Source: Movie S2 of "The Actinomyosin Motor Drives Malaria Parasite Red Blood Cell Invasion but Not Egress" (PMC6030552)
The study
The authors use a rapamycin-inducible DiCre system to delete GAP45, a component of the parasite's actinomyosin motor complex (glideosome), in cultured asexual blood stages of the malaria parasite Plasmodium falciparum. They then compare how treated and mock-treated parasites leave red blood cells and interact with new ones.

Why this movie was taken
It is the control. The parasites are GAP45:loxP treated with vehicle only (DMSO), so GAP45 is still present. Live time-lapse, single panel, greyscale differential interference contrast (DIC) light microscopy; no fluorescent marker is shown. The field contains merozoites (the small invasive parasite forms) released from a mature schizont, and host red blood cells. For egress filming, the authors synchronised parasites beforehand with a reversible PKG inhibitor (compound 2). The printed clock (h:mm:ss) runs from 0:00:00.070 to 0:04:37.298 over 87 frames, on average about 3.2 s apart; whether the spacing is even is not stated. Scale bar 5 µm.

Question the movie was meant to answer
How do released control merozoites and the red blood cells they contact behave over the following minutes, and does the shape of either change?

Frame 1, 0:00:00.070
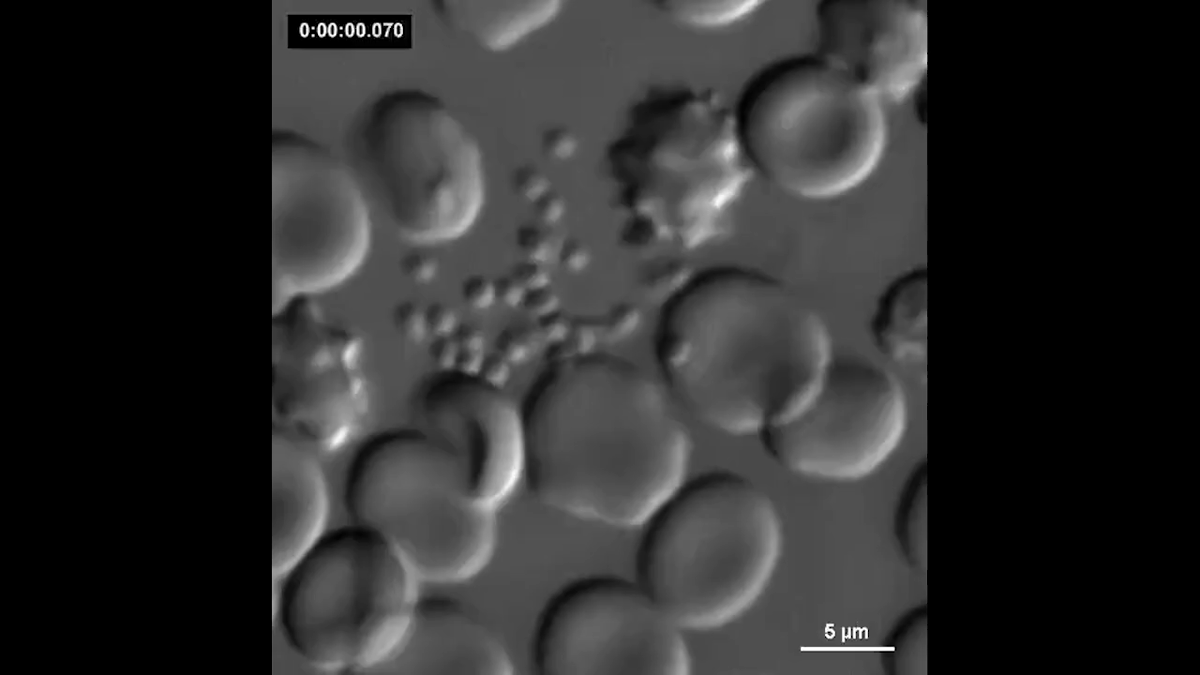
A *P. falciparum* schizont has just given up its brood: some twenty or more merozoites, each roughly 1.5 µm across, lie loose among red blood cells, so rupture of the vacuole and host membranes is already over when this clip opens. From other work, a free merozoite has only minutes to invade. It binds a red cell, often deforming it, reorients its apex, secretes rhoptry and microneme proteins to build a tight junction, and drives itself inside with an actin-myosin motor. GAP45 anchors that motor between the plasma membrane and the inner membrane complex. Here DMSO leaves GAP45 in place, so this is the baseline for motor-driven contact, host deformation and entry.

The parasites are dispersed but still grouped, mostly as compact, rounded bodies, and several touch the margins of the red cells beside the cluster. Small bumps on the red cell to their upper left and on the large cell to their right may be attached merozoites, though an internal parasite cannot be excluded in the first. Most red cells are smooth, but a few are already spiky echinocytes. Invasion can cause that, but so can culture stress, and because these cells start spiky, only later changes in smooth cells will be informative.

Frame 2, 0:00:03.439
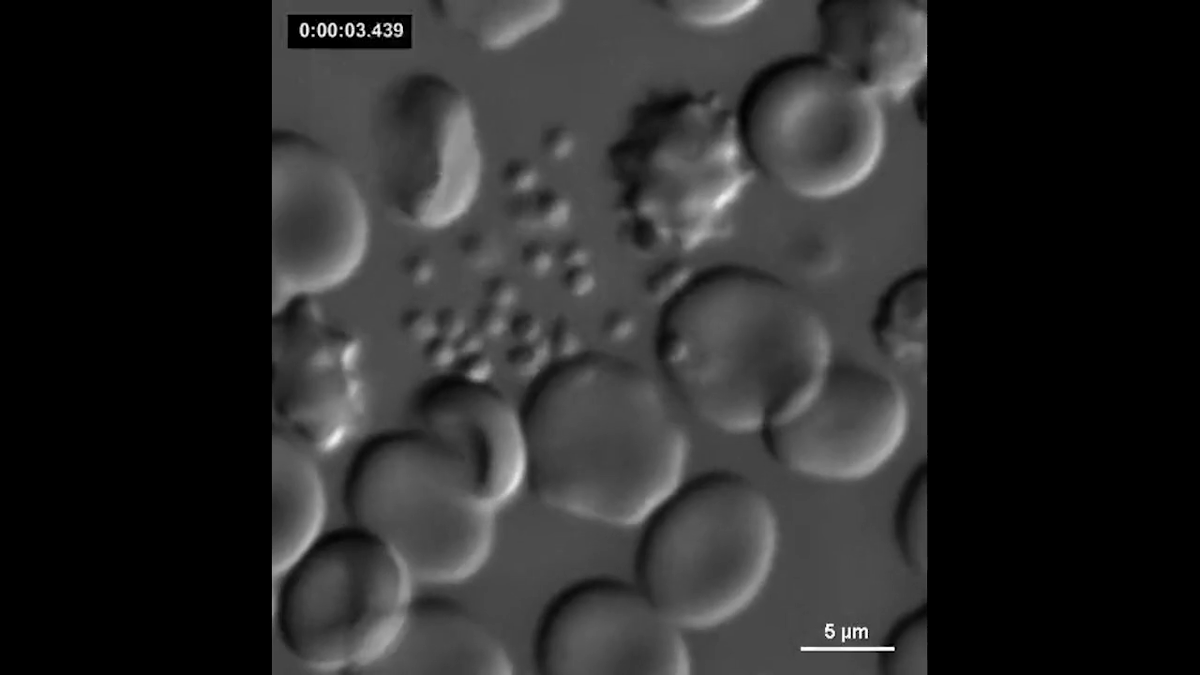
The red cell to the upper left of the brood has abruptly changed conformation. In about 3 s its smooth oval became a tilted, folded-looking body with a sharp ridge, and the bump on its lower face is no longer distinguishable. A merozoite pulling on the membrane could do this, since in other work early contact often buckles the host strongly within seconds. But one margin has blurred and the cell has shifted, so it may simply have tipped on edge, hiding the bump. No attached parasite is resolved to decide between these.

The free merozoites have reshuffled and loosened slightly, many by a micrometre or so in no common direction. Thermal motion alone can move bodies this small that far, so this is not evidence of motor activity. A few, including the outermost ones, barely moved and are probably stuck to the substrate. The bump on the large cell to the right holds its place, fitting firm attachment or an internal parasite. The other smooth cells keep their contours.

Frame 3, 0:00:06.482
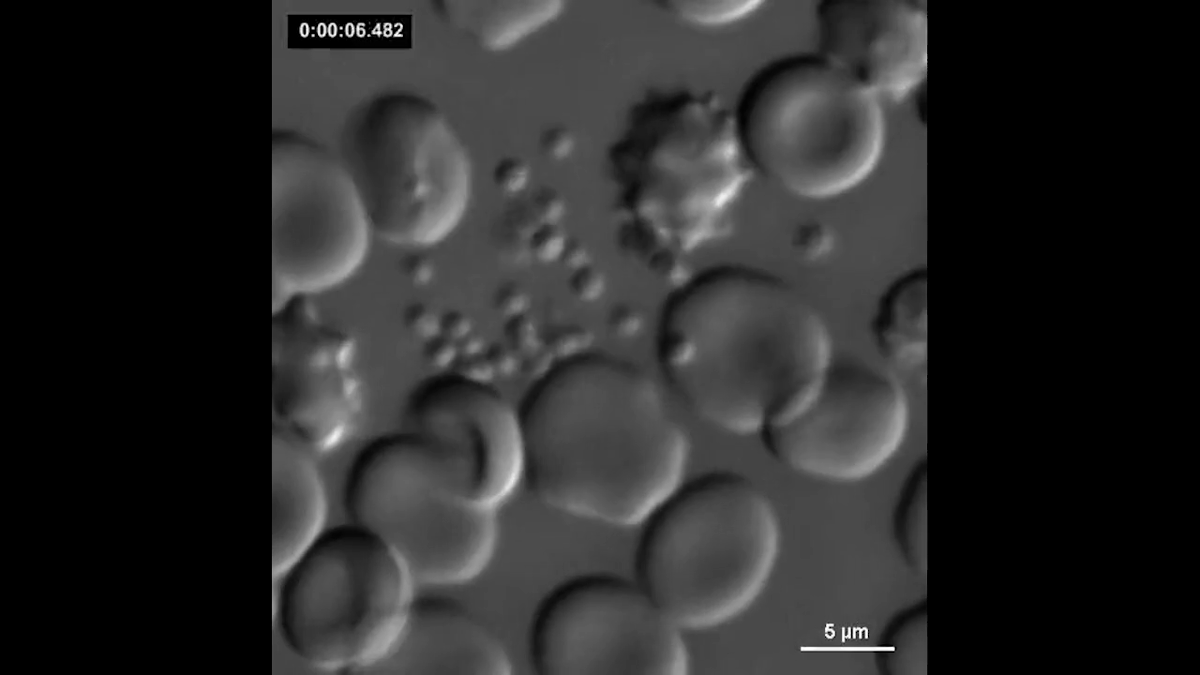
The red cell to the upper left of the brood has opened back into a smooth oval within about 3 s, so its folded look was brief and left no lasting distortion. It has also moved a micrometre or more and now touches its neighbour. A small bump has come into view on its face beside what remains of the ridge. This could be a merozoite that stayed attached while the cell rolled, or one still tugging at the membrane. In other work, pre-invasion deformation comes and goes on this timescale, but the whole-cell shift keeps simple tumbling just as likely, and no entry is visible.

The free merozoites keep shuffling, and one beyond the spiky cell has come into focus, as expected of parasites drifting in depth. Several now crowd against the large central red cell, whose margin stays smooth, so contact alone has not visibly deformed it. The bump on the large cell to the right is clearer but almost stationary.

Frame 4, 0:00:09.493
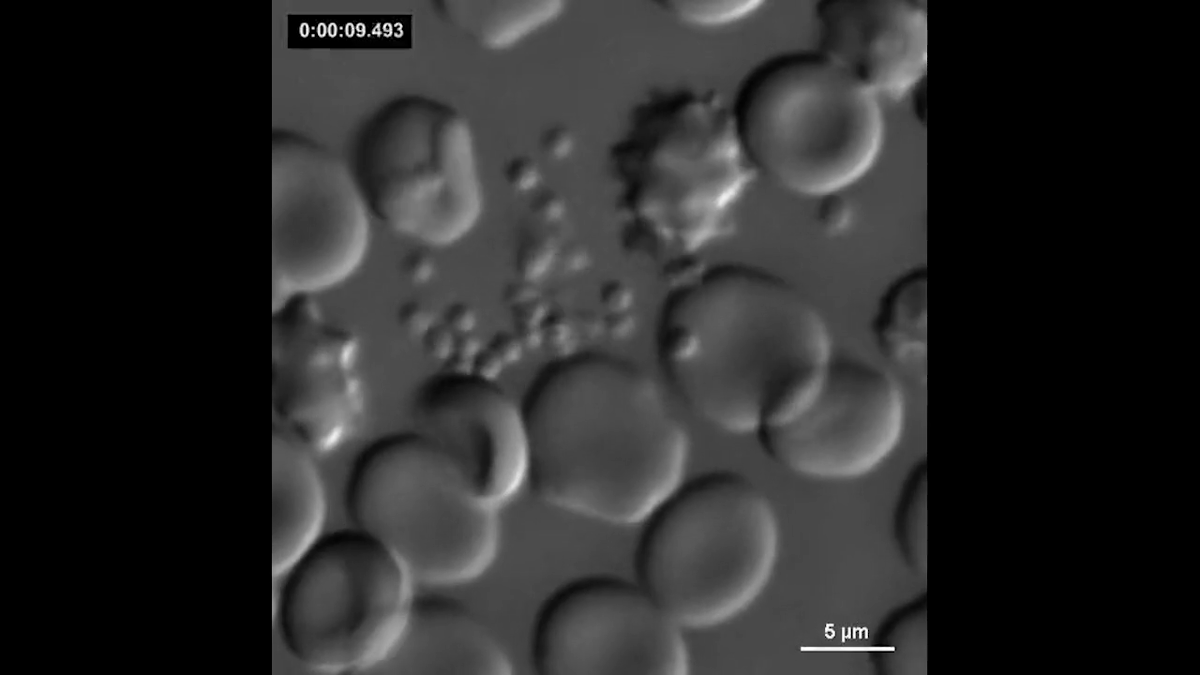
The red cell to the upper left of the brood is probably being wrapped around an attached merozoite. About 3 s after relaxing, its smooth oval has buckled again, now with a deep crease and a thick lip of membrane curling round a hollow. The folds meet close to where the small bump appeared in the previous frame. I earlier rated tumbling as equally likely. This second buckling, with neighbouring red cells still smooth, now favours a local pull, though the cell also shifted and no parasite is resolved in the fold. In other work, such repeated deformation reflects adhesins gripping the host while the parasite's actin-myosin motor pulls on them. No entry is visible.

The free merozoites regroup without a shared direction, and the lone one beyond the spiky cell has moved nearly 2 µm, still compatible with drift. Those beside the large central red cell have left its margin smooth, so contact alone still has not deformed it. The bump on the large right-hand cell stays put, without folding its host.

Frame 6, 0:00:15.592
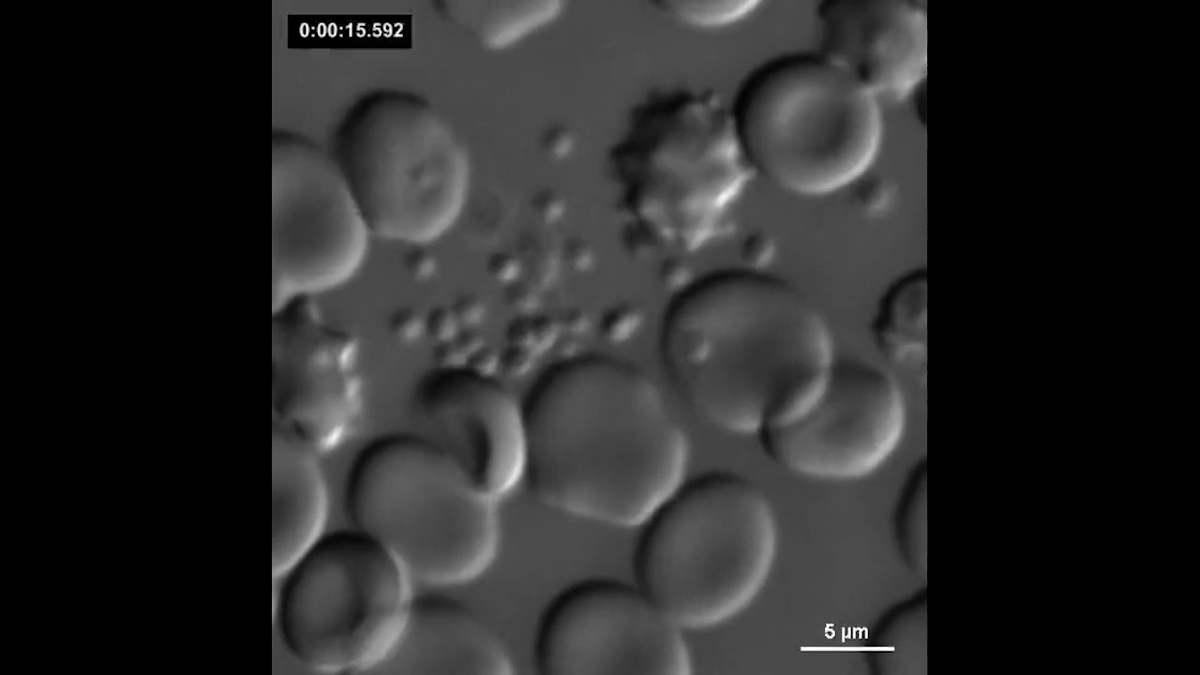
The red cell to the upper left of the brood has let go of its fold. It stayed deeply creased for at least 3 s, then reopened into a smooth oval by 15.6 s, leaving a small, dimple-like mark on its face. That fits a merozoite that has stopped deforming the membrane and remains attached, and in other work such relaxation often precedes entry. It could equally have lost its grip, and the mark is too faint to call a parasite. A free merozoite came right up to this cell at about 12.5 s, but cannot be followed afterwards.

The bump on the large right-hand cell has faded and lies about 0.8 µm further inward over the face. I had called it stationary; this could be a parasite moving across the surface while going out of focus, or one sinking in, with no host buckling either way. Two merozoites near the spiky cell both travelled rightward by 2 µm or more, which suggests shared fluid drift rather than motility.

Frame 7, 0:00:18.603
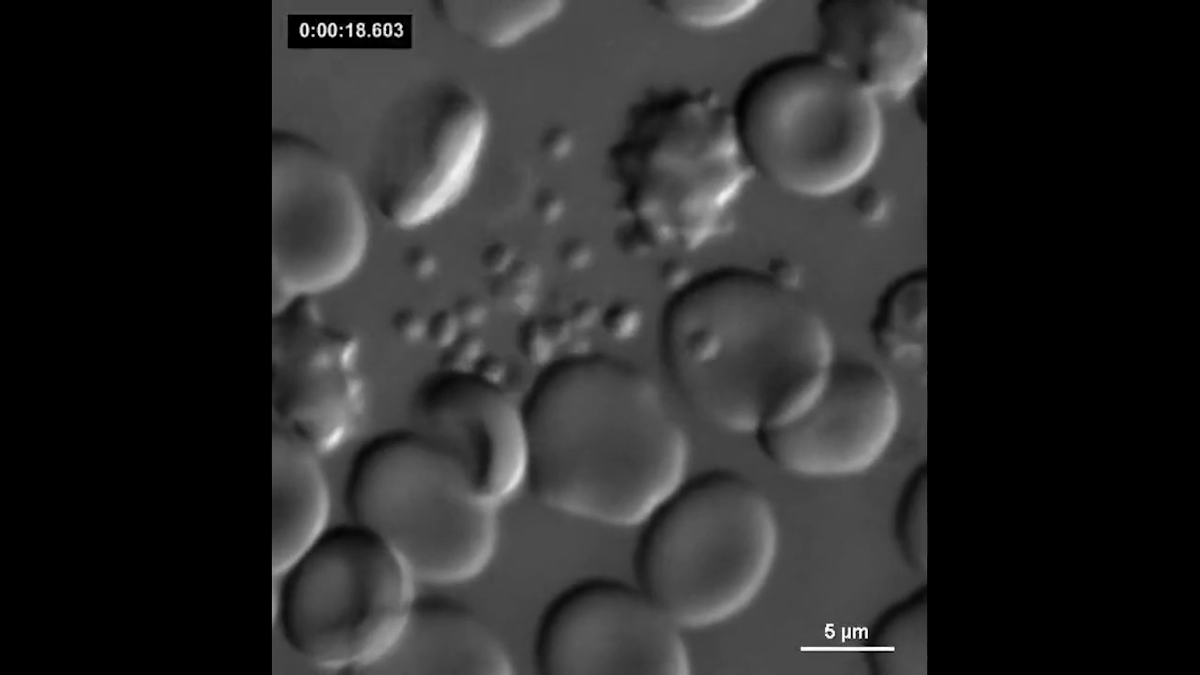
The red cell to the upper left of the brood is distorted again, so its relaxation at 15.6 s was a pause and not the letting go I suggested. In 3 s it has swung away from its neighbour by about a micrometre and reared into a smooth, steep ridge, with its far margin blurred out of focus. Repeated episodes in this one cell, while adjacent smooth cells stay quiet, fit a merozoite that is still attached and intermittently pulling. This time, though, the cell looks more tipped than creased, and the dimple-like mark is hidden, so rolling could explain much of it.

The bump on the large right-hand cell is crisp again, so its earlier fading was probably focus, not entry. It has crept a further 0.4 µm inward, making about a micrometre in 6 s, more as a loosely held surface parasite would behave than an internal one. A free merozoite has moved about 2 µm to this cell's upper margin without visibly denting it. Nearby merozoites moved much less, which favours individual diffusion over the shared drift I proposed.

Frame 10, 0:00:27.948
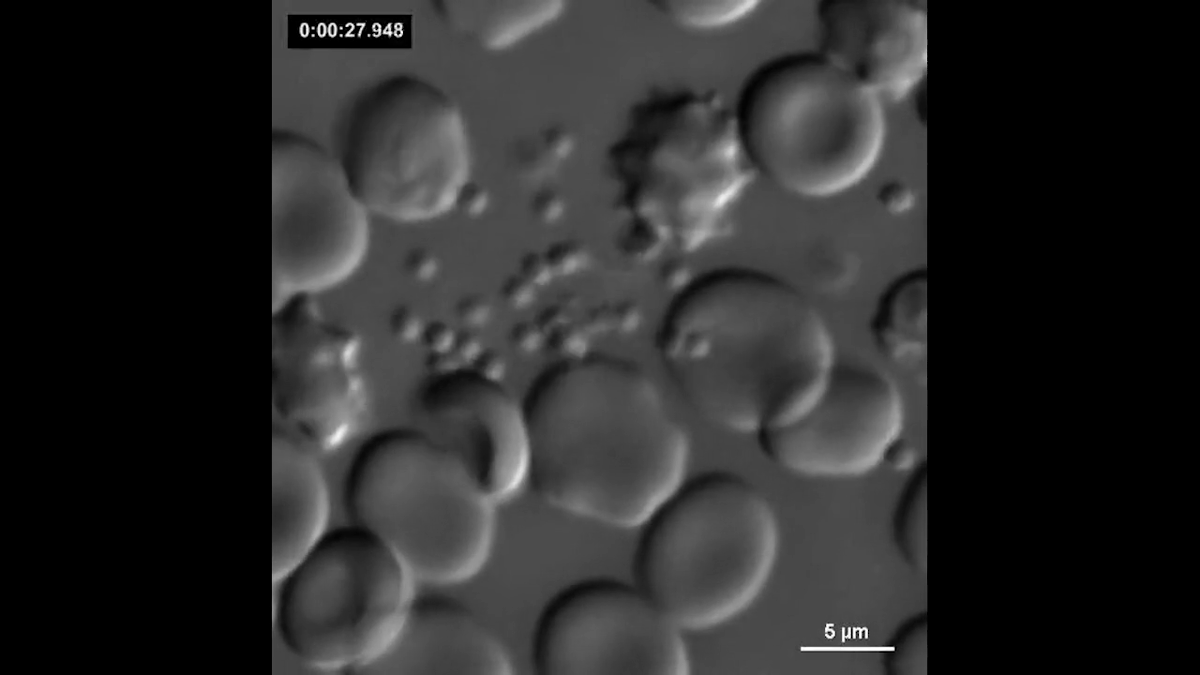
The red cell to the upper left of the brood has gone through another deformation and recovery. It stayed reared up at 21.7 s, buckled into an angular fold with a sharp corner at 24.7 s, and reopened by 27.9 s against its neighbour. Rolling alone, which I thought might explain much of the ridge, would not produce that corner. A merozoite now sits at its margin near where the corner was, a good candidate for the parasite pulling on it, though one drifting into focus there is also possible. The cell's face is faintly wrinkled, so its membrane has not fully relaxed.

The smaller cell overlapped by the large right-hand one became notched and pointed at 24.7 s, then mostly rounded up, with a merozoite at its edge by 27.9 s. This is probably a second host being deformed. On the large cell, a second body has appeared beside the bump, while the merozoite at its upper margin has drifted away and blurred, so that contact was reversible. No entry is visible.

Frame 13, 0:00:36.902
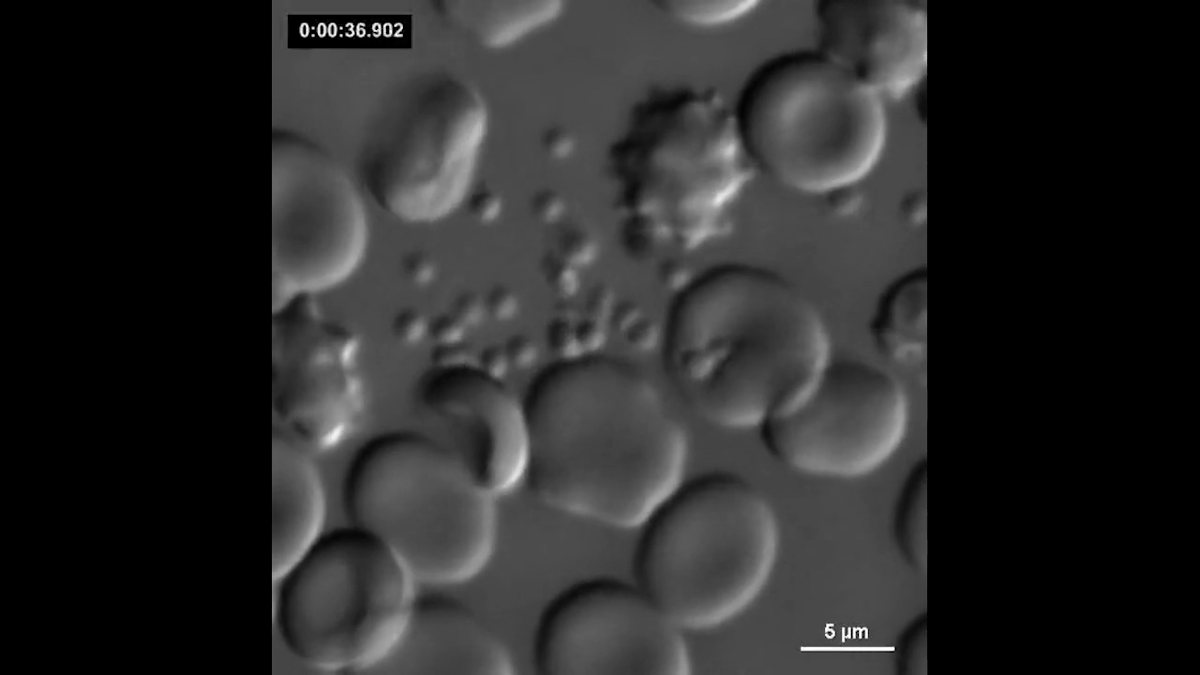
The large right-hand red cell now appears to be responding to its parasites: by 36.9 s its previously smooth face carries a groove running inward from the two bodies, and its outline has narrowed slightly. The bodies drew apart by about 1.5 µm at 33.9 s and then came back together, which suggests at least one lies on the surface and weakens my internal-parasite reading. A merozoite gripping and pulling the membrane would explain the groove, though a slight tilt could add to it.

The red cell to the upper left relaxed into a smooth oval with a dimple for at least 3 s, then reared into a ridge again and left its neighbour. The merozoite I proposed as the puller has stayed at or beside its margin from 27.9 to 36.9 s, through both the relaxed and the reared-up pose. That keeps it a candidate, but its contact alone does not track the deformation, and the dimple may mark a second, unresolved parasite.

The smaller overlapped cell has rounded up fully and its merozoite has gone from the edge, probably detached, so that contact was short-lived. No entry is visible.

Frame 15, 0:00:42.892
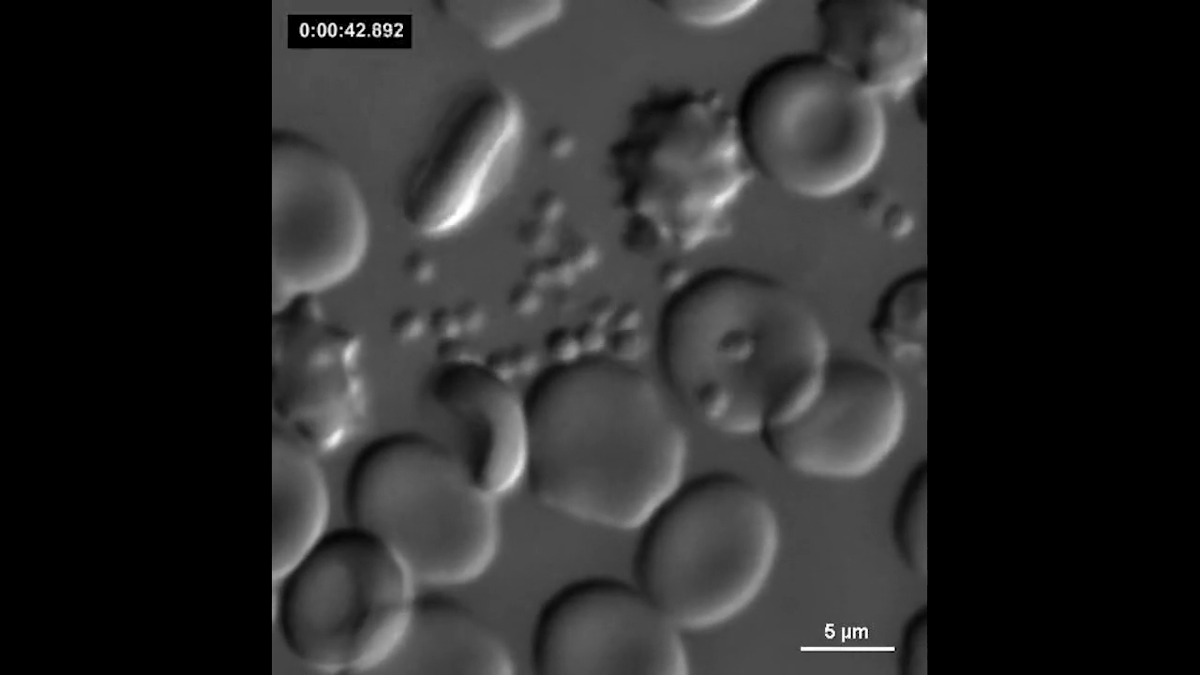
The two merozoites on the large right-hand red cell have separated, one moving toward the centre of its face and the other toward its lower margin. They lay side by side until 39.9 s and were about 3 µm apart 3 s later. Such mobility means that neither was fixed by a tight junction, and it argues strongly against my internal-parasite reading. They could be gliding, or loosely bound and being carried by thermal motion; one step cannot separate these. The host's groove has gone and its outline is round again, so any deformation was brief and elastic, and no entry is visible.

The red cell to the upper left has swung almost fully on edge, its straight, narrow profile resembling a biconcave disc seen from the side. My candidate puller had left its margin by 39.9 s, yet the host went on to tip further, so that parasite was not needed for this pose. No merozoite is clearly resolved on the cell now. Tipping therefore explains its ridges better than I allowed, though not the angular corner at 24.7 s.

Merozoites lined along the central red cell still leave its margin smooth.

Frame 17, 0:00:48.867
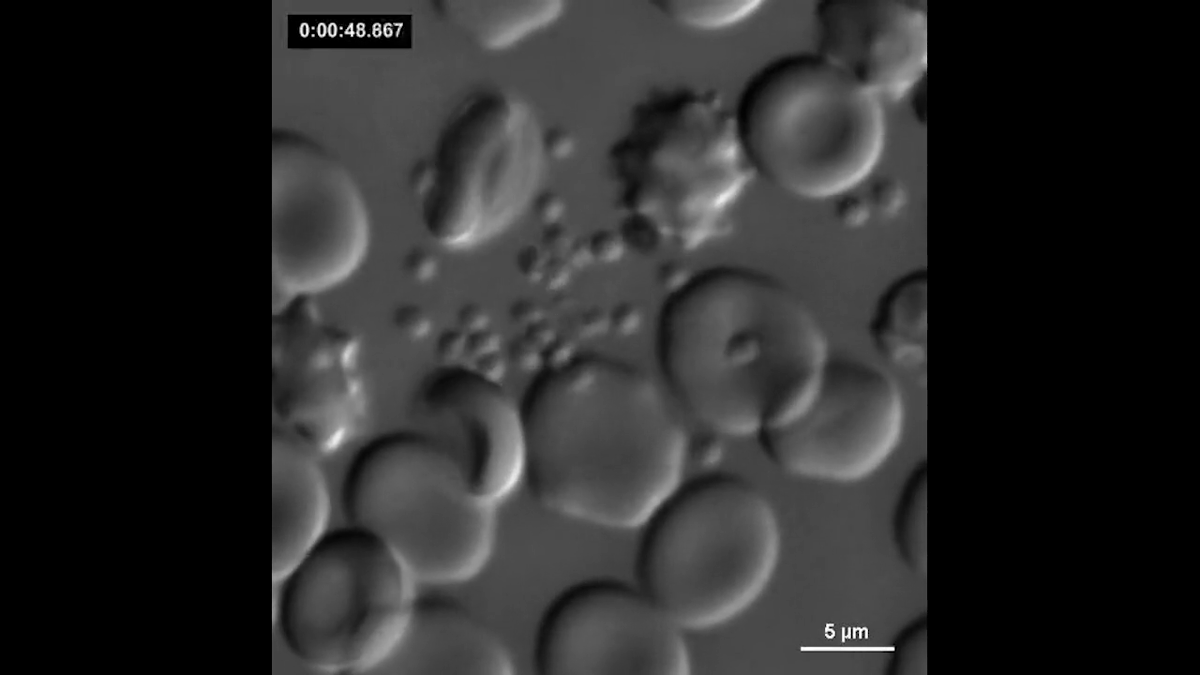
One of the two merozoites on the large right-hand red cell has let go. By 45.9 s it had crossed to the cell's margin beside the central cell, and by 48.9 s it lay in the gap beyond. It covered about 2 µm per step but changed direction between them, which fits a loosely held parasite diffusing away better than directed gliding. Its partner stays near the middle of the face without folding the host, so it is probably held more firmly.

The red cell to the upper left is rolling back from its edge-on pose, exposing a ridge beside a central hollow. A merozoite has become visible at its outer margin, hinted at from 45.9 s. It could be an attached parasite that the cell had been hiding, making it a new candidate for the puller, or simply a drifting one.

A small body, probably a merozoite, now overlaps the central red cell's upper rim. The host keeps its shape apart from a slight unevenness there, and no entry is visible.

